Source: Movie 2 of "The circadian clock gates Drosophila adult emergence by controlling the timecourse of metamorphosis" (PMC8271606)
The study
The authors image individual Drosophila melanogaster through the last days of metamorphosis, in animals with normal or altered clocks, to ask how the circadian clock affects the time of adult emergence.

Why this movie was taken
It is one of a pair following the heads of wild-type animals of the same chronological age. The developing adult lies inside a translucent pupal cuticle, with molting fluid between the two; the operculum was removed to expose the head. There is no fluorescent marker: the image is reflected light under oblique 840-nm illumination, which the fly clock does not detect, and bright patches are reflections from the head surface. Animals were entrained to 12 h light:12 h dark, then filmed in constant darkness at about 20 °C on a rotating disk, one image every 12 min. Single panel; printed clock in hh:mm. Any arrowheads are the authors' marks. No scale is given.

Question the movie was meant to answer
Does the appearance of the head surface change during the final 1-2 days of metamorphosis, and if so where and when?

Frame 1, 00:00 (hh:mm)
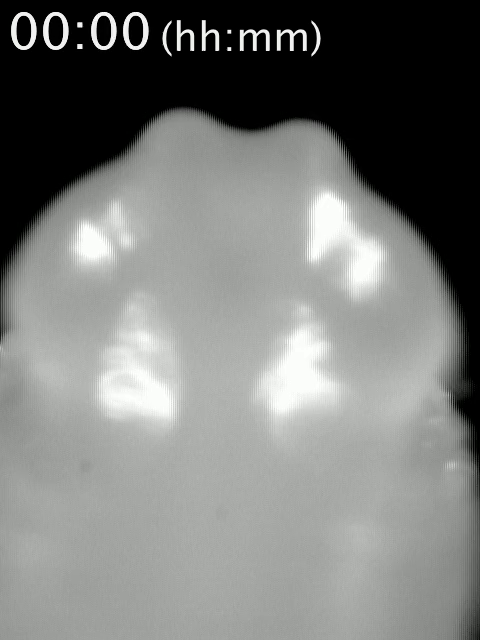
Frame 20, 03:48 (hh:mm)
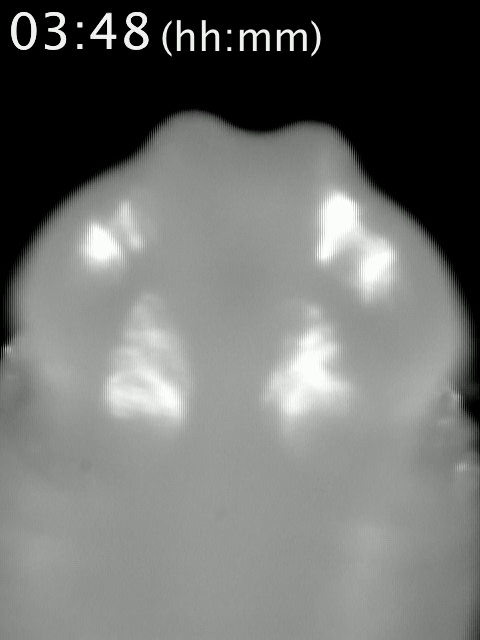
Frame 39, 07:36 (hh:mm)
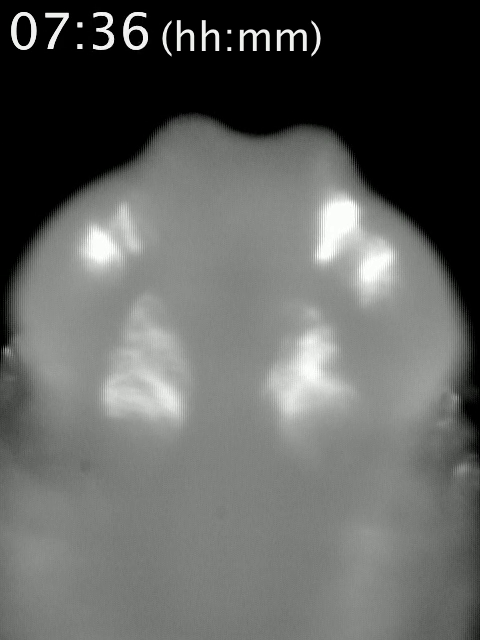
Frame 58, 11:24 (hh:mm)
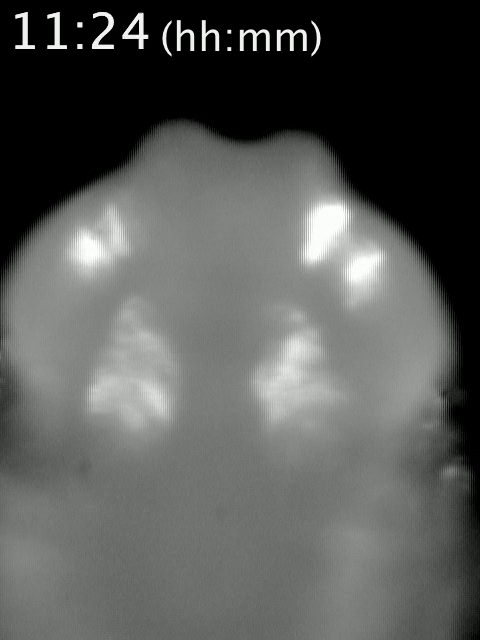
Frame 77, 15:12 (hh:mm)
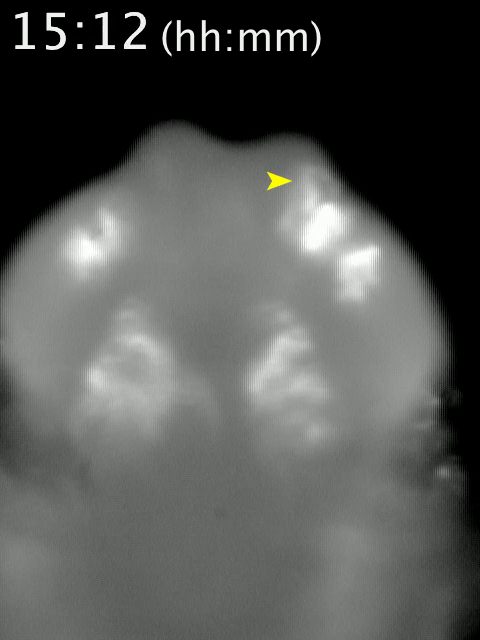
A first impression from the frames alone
The head outline slowly recedes for about 20 h, then creeps forward again for hours before the abrupt expansion. The notes treat the contour as holding until 28:36. Across the sheets, the antennal bulge tips appear to sit progressively farther back from 00:00 to about 20:00, by a few percent of head width judged by eye. They then return almost to the starting level between about 22:12 and 27:24, before the sudden advance at 28:48. The shoulders beside the bulges do not return to their early fullness: by 24:00-28:36 the eyes look rounder and the front looks more like a distinct snout. Recession starts before any wrinkling, so fluid volume may fall gradually from the beginning, with texture changing only once the pupal cuticle goes slack. The slow forward return could be a pressure build-up hours before the recognised emergence movements. A slow shift or tilt of the whole animal is the main alternative.

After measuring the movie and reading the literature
Fly head sinks back, then advances before emergence
In both filmed flies (2 of 2) the front of the head outline sinks back slowly for many hours, then, roughly 5 to 9 hours before the sudden swelling that precedes emergence, it creeps forward by 4-6% of head width, with the eye outlines moving forward too.

The fly inside its pupal case changes shape before the sudden swelling that starts emergence. The first reader saw the front of the head recede for about 20 h and then creep forward. In both filmed animals (2 of 2) the measurement confirms this. What drives either phase is untested: there is no side view, no mark known to sit on the adult thorax, no pressure or fluid reading, and no animal that fails to emerge.

I traced the outline at a fraction of local brightness because the picture dims by 40%. In the main movie the antennal bulges recede 23.5 px, about 5% of head width, by 19.4 h. Part of this is drift: a case-edge landmark moves 7-10 px backward. After subtraction 16.9 px remain, 11.5 px of them before visible roughening. A second case fragment drifted further and would nearly halve the corrected value. In the paired animal the corrected recession is 13.1 px, but only 2.4 px precede roughening. This fits a fluid-filled pupal cuticle deflating onto the head, as the paper's account of molting-fluid resorption would predict. Evaporation through the opened case is not excluded.

The return is harder to dismiss. It covers 18.5 px in the main animal and 25.2 px in the other, 4.1% and 5.9% of head width, and survives every edge definition, with or without registration. The case marks and flank texture do not advance; they drift backward. Eye outlines move forward too: 15-20 px by single-eye fits, and 11-17 px by the level of the right eye's widest point. But this is not a rigid shift. Moving both eyes together without shrinkage fits poorly; they also draw together by 2-4%. Tilt, sliding, neck extension and some eye reshaping therefore remain open.

The return starts six hours apart on the two film clocks, yet 6.4 and 5.8 h before each animal's own jump. Other edge definitions give 6.2-9.0 h and 4.8-7.2 h, so a fixed interval is only suggested. The claim that the shoulders never recover is partly wrong: upper-head width recovers partly in one animal and almost fully in the other, while mid-eye width stays reduced.

The paper plots roughness, not outline; its other figures do not show head position. Fluid loss and apparent shrinkage are known in tsetse, and ptilinum expansion at emergence in Drosophila. I found no report of the slow advance, but searched only open papers, and older eclosion work may contain it. Pressure build-up remains a guess.

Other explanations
Whole-mount drift: present and backward (7-10 px main, about 15 px Movie 1), so it inflates recession but has the wrong sign for the return. 5% as cause of the return.
Brightness or threshold artefact: three edge fractions keep the cycle in 2 of 2; recession size varies by about 10-15% and onset by up to 2.8 h. 3%.
Evaporation through the removed operculum: not excluded for recession, since both animals start receding at film start; the paper kept the chamber humid. 20% as main cause of recession.
Head tilt or nodding: one view cannot separate it from translation, and the 2-4% narrowing would suit a tilt. 30% for the return.
Whole adult sliding forward: flank texture may lie on the case rather than on the thorax, so its failure to advance does not exclude sliding. 25%.
Front-only swelling (ptilinum) with no head movement: against, since eye outlines and the eye's widest level move forward in 2 of 2; for, since tips exceed eyes by about 5-10 px in Movie 1 and the saddle outruns the bulges in main. 15%.
Eye reshaping as the cuticle clings and dries: outline displacement and shrinkage are partly interchangeable in the fit, so some of the eye 'advance' may be shape change. 20%.

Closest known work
Nearest: PMC4940448 (opened by passages), near-infrared imaging of tsetse pupae. It quotes Bursell 1958 that fluid under the pupal skin is gradually reabsorbed and the skin dries, and reports eyes and frons appearing to shrink in the days before emergence. Same: fluid loss and apparent shrinkage. Left as new here: measured outline recession in Drosophila, and the forward return.
PMC8271606 (source; passages): same animals, fluid resorption inferred from reflections, no outline measurement.
PMC7225733 (opened by passages): operculum opening in Drosophila needs ptilinum expansion, normally after molting-fluid resorption. No slow advance hours earlier in the passages.
PMC5412940 (opened by passages): blow-fly micro-CT, ptilinum present from pharate adult onset; no head displacement found.
PMC10671814 (opened by passages): Drosophila thorax around eclosion; nothing on pre-emergence head position found.
PMC5319339 (opened by passages): blow-fly head eversion, an earlier stage.
PMC9808536 (abstract only): G stage 3 h before eclosion.

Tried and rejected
Fixed-threshold contours: rejected, brightness falls 40%. Dark spots as landmarks: rejected, camera dust. Second case fragment in main: lost after about frame 100; before that it drifted 17 px against 8 px. Movie 1's two case marks diverge sideways by up to about 23 px, so the case is not rigid. Left-eye fits failed in main frames 1, 25, 50, 123 and 138 and were poor in Movie 1 frame 80. Rigid translation of both eyes: rejected as a full description in both animals. Shoulder concavity: no clean trend. Step-like motion not interpreted: plateaus may come from 1-degree sampling, filtering and compression. A fixed interval from roughening onset fits less well than one before the jump (8.4 and 10.4 h against 6.4 and 5.8 h at the middle edge fraction), but two animals cannot settle it.

